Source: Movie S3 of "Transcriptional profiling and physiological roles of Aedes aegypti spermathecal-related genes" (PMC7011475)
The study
The authors compare RNA from spermathecae (the female organs that store sperm) of virgin and inseminated Aedes aegypti mosquitoes, choose eight transcripts, and knock each down by injecting double-stranded RNA into adult females to test its role in sperm storage and reproduction.

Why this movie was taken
It is part of the inspection of stored sperm after knockdown. The female was injected with dsRNA targeting AeSigP-66,427, a putative Na+/Ca2+ exchanger, and allowed to mate. One day after mating, the spermatheca was filmed to view sperm inside the reservoir, the rounded capsule where they are stored. Spermathecae were freshly dissected in PBS, placed under a cover slip and viewed by light microscopy (Olympus BX50) at room temperature. No fluorescent marker or stain is described, so colours are not reporters. Single view; a companion movie shows a control injected with dsEGFP. Each female has one large and two smaller spermathecae (reservoir diameters about 100 and 75 µm); which one is filmed is not stated. Frame interval and scale are not given.

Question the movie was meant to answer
Do the sperm inside the reservoir move, and if so how much and where?

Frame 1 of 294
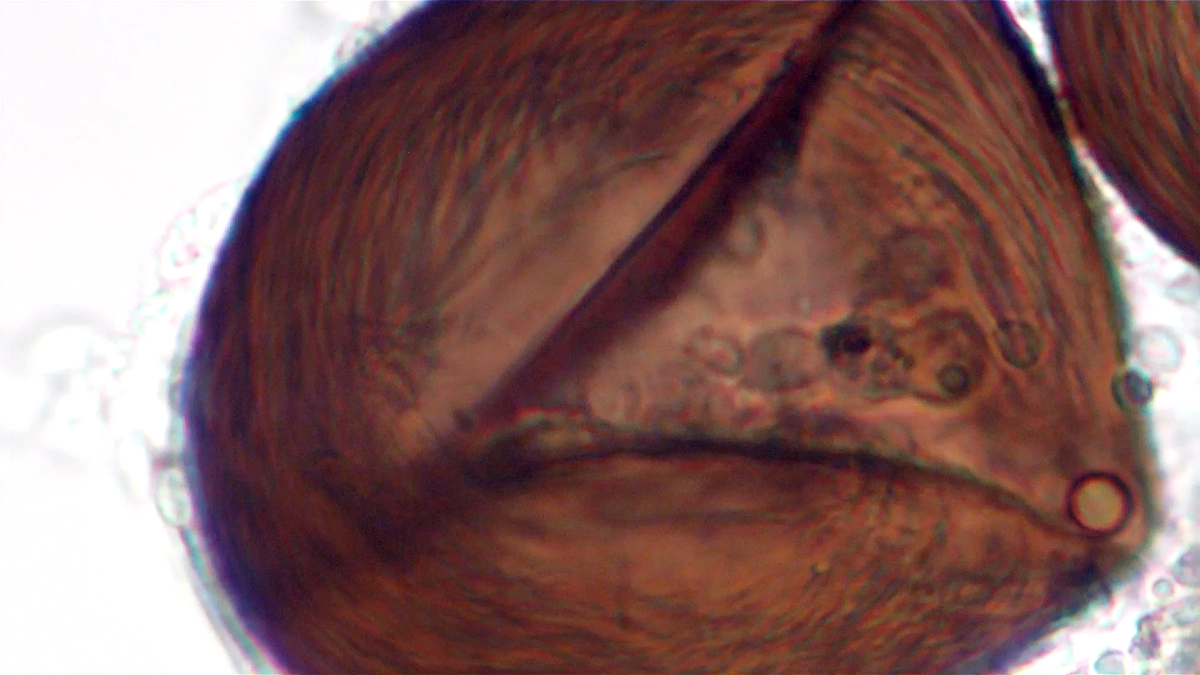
The organ is a spermatheca, where a female *Aedes aegypti* keeps sperm from mating for use throughout her egg-laying life. Its reservoir is lined by hard, tanned cuticle, whose natural pigment provides much of the contrast here. Secretory cells sit on the outside of the capsule and probably nourish the sperm within [PMC13264323], and stored sperm in healthy mosquitoes typically circulate in aligned streams as their flagella beat.

This female received dsRNA against AeSigP-66,427, a putative Na+/Ca2+ exchanger; how far expression fell in her is not shown. Such exchangers usually use the Na+ gradient to export Ca2+, and flagellar beating is sensitive to both ions. The knockdown therefore probably tests whether female tissue maintains a luminal environment that supports motility.

Insemination and storage have succeeded: dense, fine filaments, consistent with long sperm flagella, sweep in parallel arcs along the curved wall, while the central lumen looks sparser. Part of the neighbouring reservoir shows similar striations. Two sharp, dark creases meeting inside the outline suggest that the stiff capsule has buckled, probably under the cover slip, which could itself constrain sperm movement. Rounded bodies over and around it may be gland or epithelial cells, or droplets released by dissection. Alignment shows how the sperm are packed, but a single frame cannot show whether they are beating.

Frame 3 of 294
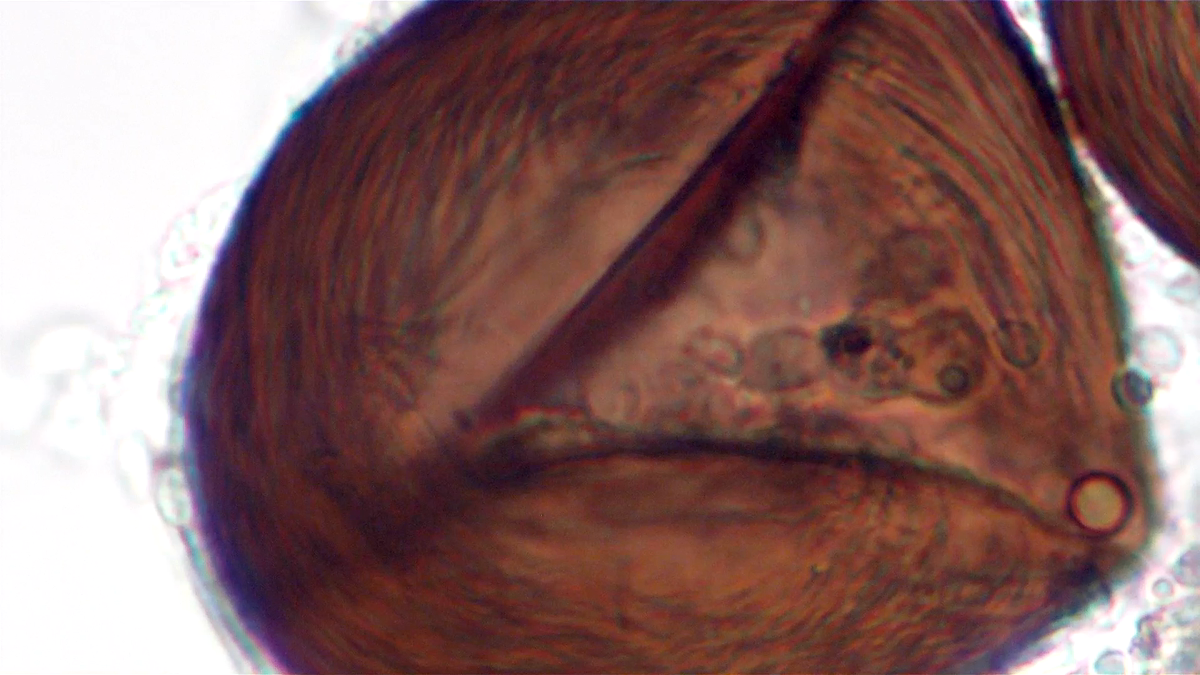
The sperm mass keeps its arrangement over this very short interval. The same parallel arcs follow the capsule wall, and the same looser strands fan into the sparse lumen beside the crease. Fine striations within the bundles differ slightly between frames. That could be flagella beginning to shift, but the differences are too small to separate from frame-to-frame noise, and no strand can be followed travelling in a consistent direction.

The lack of net displacement does not show that the sperm are immotile. Flagella packed this tightly can beat while the bundle as a whole barely moves, and the interval may be too brief to reveal slow circulation. The cuticular folds and the rounded bodies stay in place, so the capsule is not visibly contracting, being deformed further or drifting. These structures therefore give a fixed reference for judging sperm movement, and any effect of the exchanger knockdown remains undetermined.

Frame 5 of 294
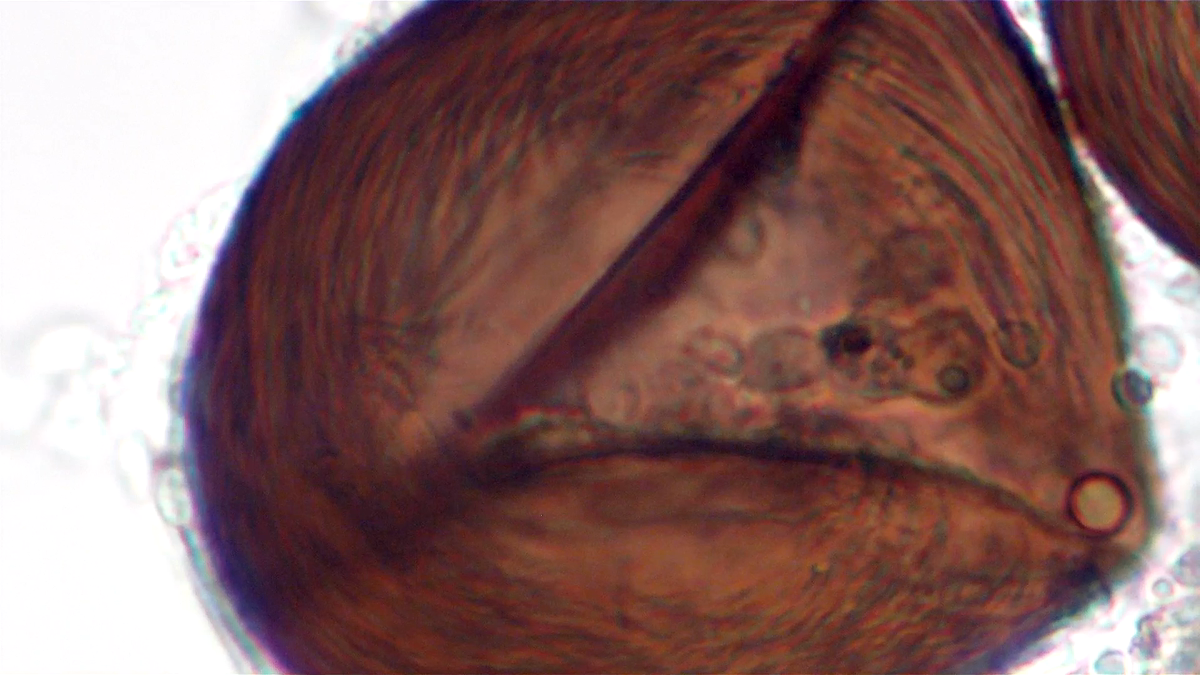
Some sperm at the inner edge of the mass now appear to be moving in place. Beside the oblique crease, one short dark strand that sloped toward the fold becomes flatter and less distinct over successive frames, and the loose strands fanning into the sparse lumen change their spacing. The crease and the rounded bodies nearby hold position, so drift of the whole organ does not explain this. Flagellar bending is the likely cause, although a strand tilting slightly out of focus or being pushed by its neighbours would look similar.

The shift is small, and the arcs packed along the wall keep their course with no traceable circulation. This slightly strengthens the earlier hint of motility: at least some sperm probably still beat after the exchanger knockdown, with movement easiest to see where strands are loose. How vigorous it is compared with controls remains unknown.

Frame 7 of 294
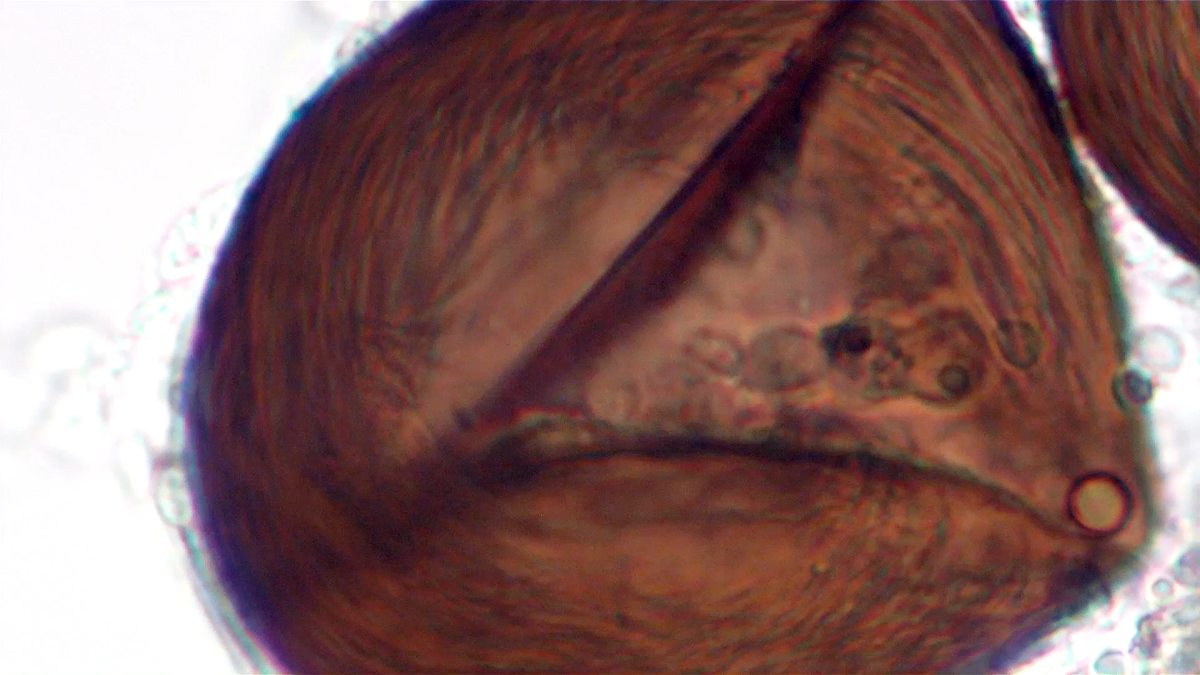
The loosest sperm, along the inner edge of the mass, continue to shift slightly while the packed sperm stay in place. The short dark strand beside the oblique crease, already flattening earlier, fades further, and neighbouring strands fanning into the lumen change in spacing and sharpness. The creases and rounded bodies hold still, so this is local movement, probably low-amplitude flagellar bending, although passive jostling or strands slipping out of focus remain possible.

Nearer the meeting point of the creases, a tuft of short strands lies across the main arcs and keeps its overall form. These may be flagella turning where the bundle bends, or sperm at another depth. The tuft's persistence, like that of the wall-hugging arcs, shows no bulk circulation over this brief interval. The evidence still favours some residual motility after knockdown, but does not reveal beat frequency or whether the exchanger's loss has weakened it.

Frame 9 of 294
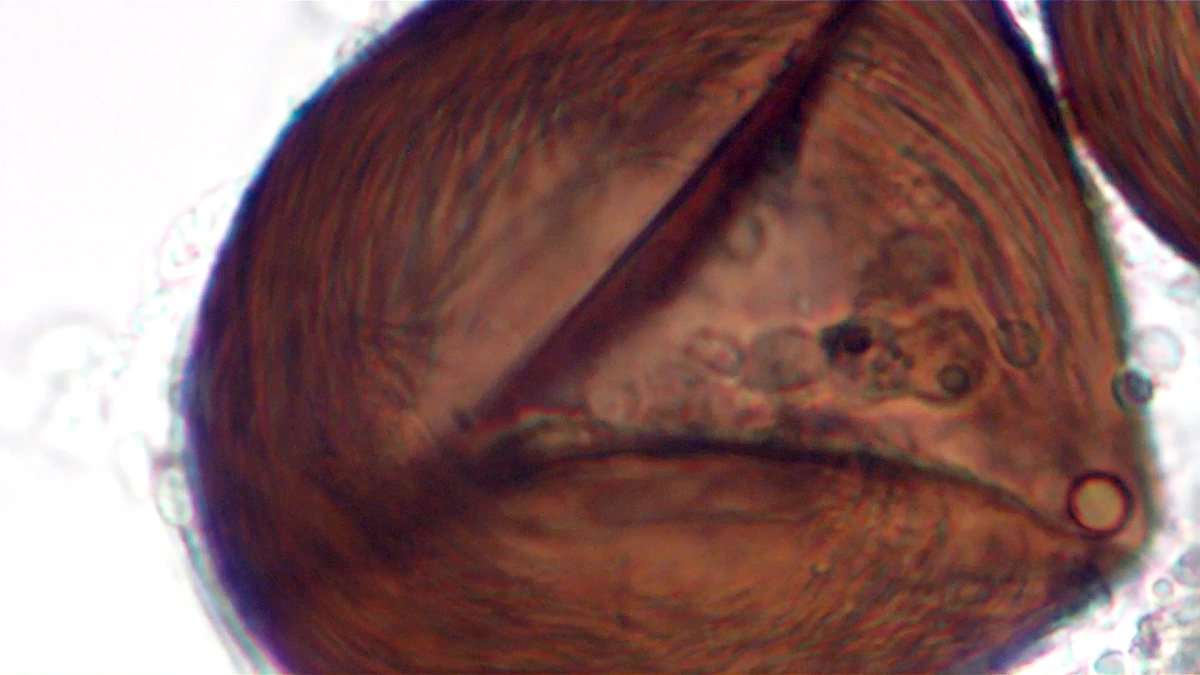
The stored sperm hold their overall arrangement, with only slight reshaping at the loose inner edge of the mass. Beside the oblique crease, the thin strands near the fading one described earlier remain visible as a shallow arc bowing toward the fold, so that fading is better read as bending or a change of focus than as a sperm swimming away. The strands fanning into the sparse lumen change a little in spacing and contrast, close to the limit of what can be told from frame-to-frame noise.

The crosswise tuft and the wall-hugging arcs keep their places, with no traceable stream. If the flagella are beating, they are probably flexing against their neighbours with little net travel. Such confinement is plausible in a packed, buckled capsule, so the lack of circulation cannot yet be attributed to loss of the exchanger.

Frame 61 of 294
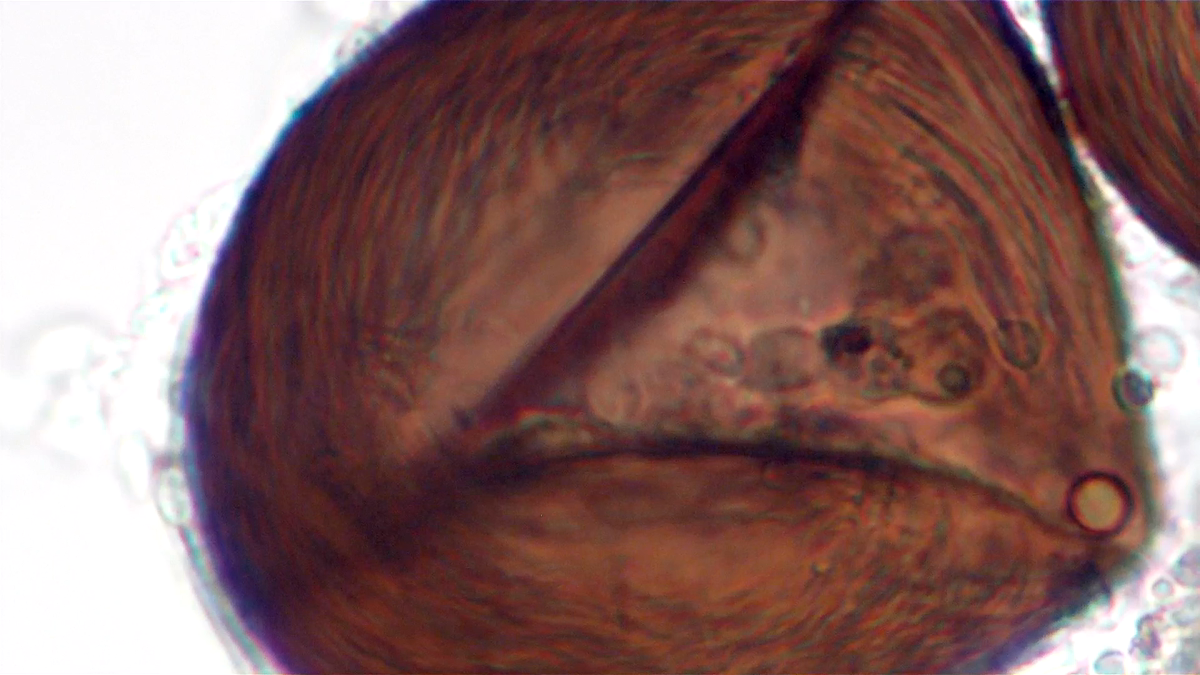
The sperm along the loose inner edge are beating in repeated cycles. Beside the oblique crease, a slender strand dips toward the fold, splays into two and rises again, reaching its low point near frames 15, 31, 39, 48 and 59, or about every 8 to 16 frames. Each swing is small, about a hundredth of the capsule's width, and different parts of the strand dip within a frame or so of each other, while the crease and rounded bodies stay fixed. Passive settling would not return again and again to the same place, so flagellar beating is much the likeliest cause, and some sperm are motile after the knockdown.

The packed sperm do not share this rhythm. The fine pattern of the wall arcs is unchanged, which argues against visible streaming as well as bulk movement, since sperm sliding along the arcs should carry that pattern with them. The crosswise tuft persists but its strands slowly rearrange and are less sharply defined. Beyond the other crease, where strands cross, small dark segments begin to shift from about frame 40, so sperm also rearrange in that part of the lumen. The rounded bodies are not jostled, so they probably lie outside the moving sperm. The firm dark lines along the opposite wall are equally static and may be cuticular wrinkles rather than sperm.

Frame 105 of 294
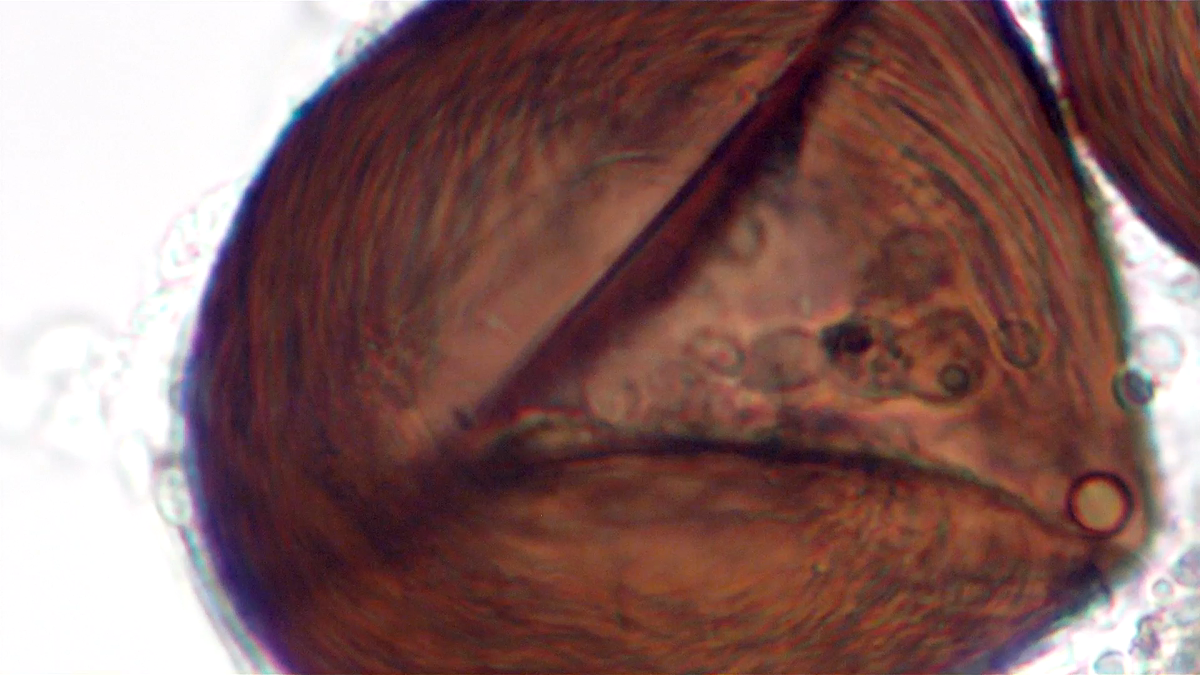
The loose flagella keep beating with a steadier rhythm, while sperm elsewhere in the capsule rearrange. The slender arc beside the oblique crease dips near frames 70, 81, 92 and 102, about once every 10 or 11 frames. Each time its outer end sharpens, separates into two strands and blurs again, and its average course barely shifts. The changing sharpness of this arc is therefore mostly one phase or another of a repeating beat.

The crosswise tuft reorganises more quickly here than before: between about frames 80 and 102 its short strands break up into a granular patch with a new arrangement in the same place. Its changes do not follow the rhythm of the arc, so these may be entangled flagella that slip past one another, or segments tilting through focus. Near the outer end of the oblique crease, a small dark mark, perhaps a bent flagellum against the fold, slides along it toward the meeting point of the creases around frames 93 to 98. Beyond the other crease, dark segments also change place abruptly until about frame 100.

The wall arcs keep their fine pattern, as do the creases and rounded bodies. Sustained beating suggests that these sperm still have energy after the knockdown, with packing probably limiting their travel. Any deficit relative to controls cannot be judged here.

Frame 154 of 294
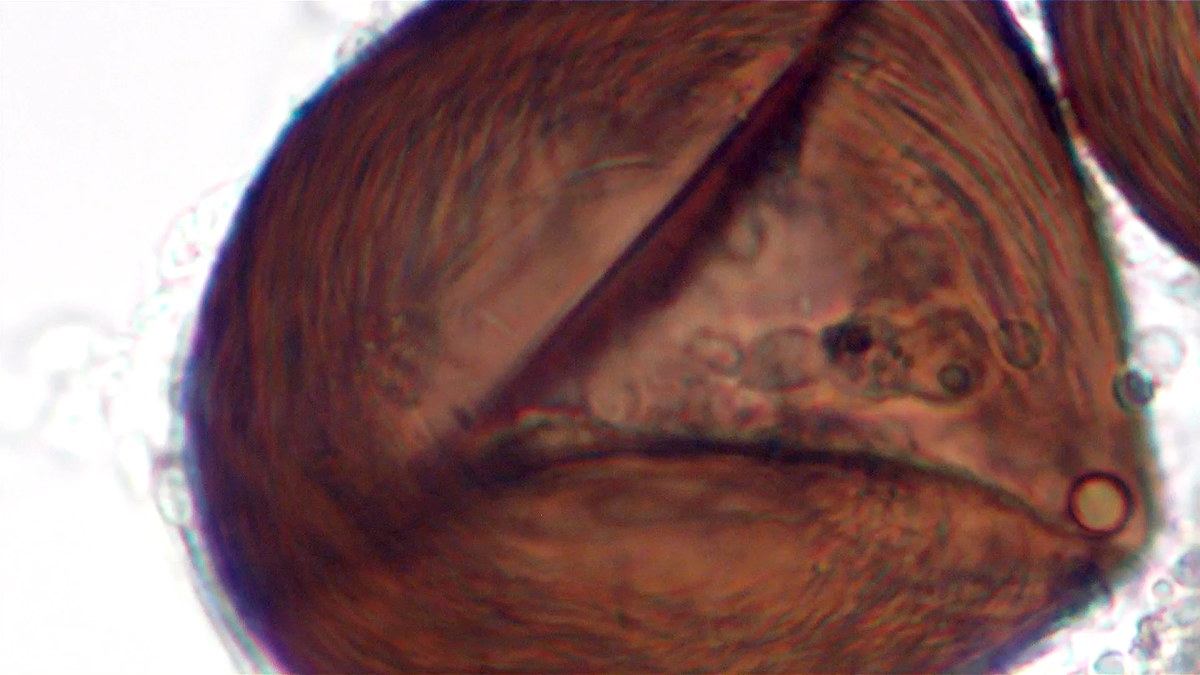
The loose flagella are still beating, but their rhythm slows. The slender arc near the oblique crease dips at about frames 112 and 121, then only at 137 and 153, so the cycle lengthens from roughly 10 frames to 16 while the swing stays similar. Slower beating could reflect drag from neighbours, a change in the flagellum's own state or conditions in the lumen, and the film does not separate these. More of the arc can now be followed back into the fan of strands leaving the packed mass, and this inner part lies nearer the wall than before. It is probably the free part of one or a few long flagella whose remainder is held among neighbours.

*Aedes aegypti* sperm are about 250 µm long [PMC6898104], longer than the reservoir is wide, so they must lie curved. Near the outer end of the oblique crease, the small dark mark slides again at about frames 126 to 133, farther toward the meeting point of the creases. Its two steps together cover about a twentieth of the capsule's width, so something is displaced along the fold, probably a bent flagellum pushed by its neighbours. The short pale fleck lower in the lumen has not shifted, so nothing sweeps it along, although it may be a mark on the capsule. The wall arcs and granular patch persist, so motility after knockdown still appears local.

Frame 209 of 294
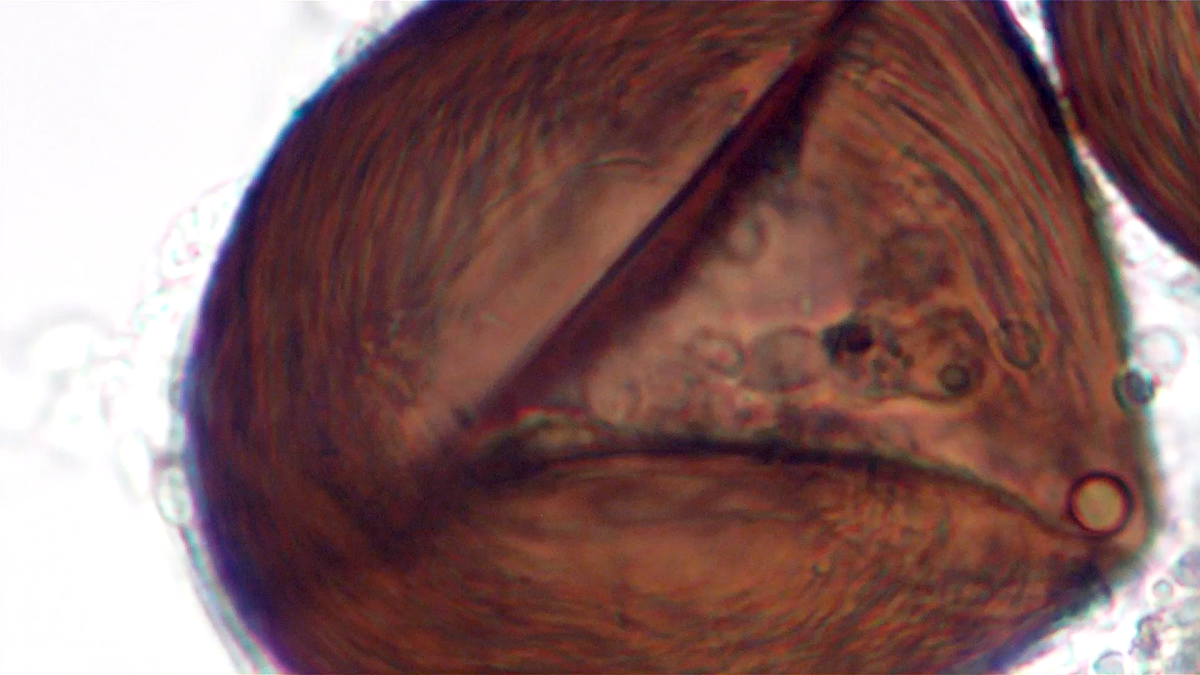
The loose flagella keep beating at the slower rate, with the slender arc dipping near frames 171, 187 and 202, every 15 to 18 frames. Its brighter outer part ends near the same spot beside the oblique crease. A fainter companion strand beneath it separates after each dip, swings out toward the crease and closes up again. Because the companion keeps step with the arc, it is probably either another part of the same flagellum bending or a neighbour beating with it. The inner link to the fan moves in the same rhythm. The wall does not, so the capsule is not rocking the sperm.

The dark mark on the outer part of the oblique crease leaves the edge of the fold at about frame 160, and by about frame 190 a compact dark body is clear just off the crease, where a fainter mark already lay. This could be a flagellum lifting away from the fold or coming into focus. Either way it is a slower, irregular rearrangement that does not follow the beat.

The granular patch is somewhat less distinct, within the range of passing rearrangements. The wall arcs and pale fleck keep their places, again showing no bulk stream. Some sperm remain motile after the knockdown, but whether their restraint reflects packing, the buckled capsule or altered luminal ions remains unresolved.

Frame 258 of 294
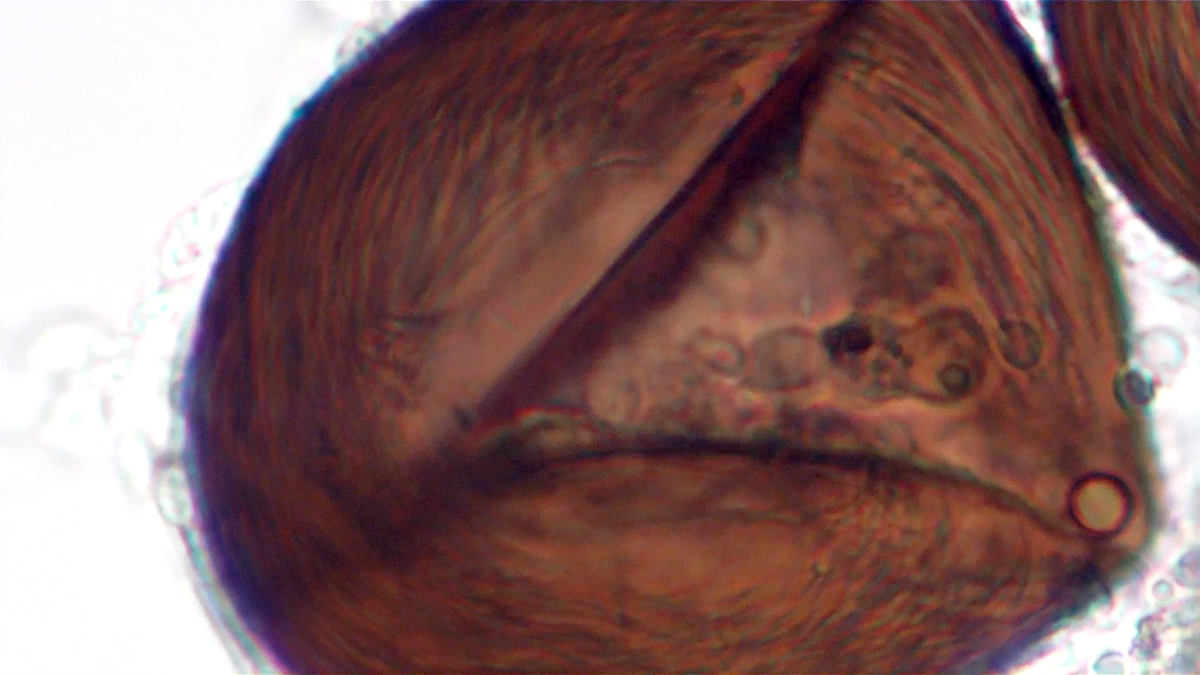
The loose flagella beat faster again without joining a stream: after a dip at about frame 219, the slender arc beside the oblique crease dips near 229, 241 and 254, every 10 to 13 frames. The earlier slowing was therefore not a steady loss of activity. With each cycle the outer part splits into two strands and then shortens to a fainter tip, as before.

Along the outer part of the oblique crease, a dark mark reappears at the fold around frames 216 to 222 and slides away from the meeting point of the creases, while a second mark travels to meet it. By about frame 245 a dark mark lies close to where one rested before the first slide. The displacement can thus be reversed, which suits a bent flagellum pushed back and forth by active neighbours better than one-way relaxation of the capsule, although identity across the gap is not certain.

In the crosswise tuft, a dark strand becomes distinct across the upper part from about frame 238 and creeps slowly toward the meeting point of the creases. The tuft has only partly regained its first arrangement, so its sperm probably rearrange while remaining entangled rather than simply tilting out of focus and back.

The wall arcs, pale fleck and creases hold position. Motility after the knockdown appears sustained but confined to loose or crossing strands. Whether controls circulate more vigorously cannot be judged from this film alone.

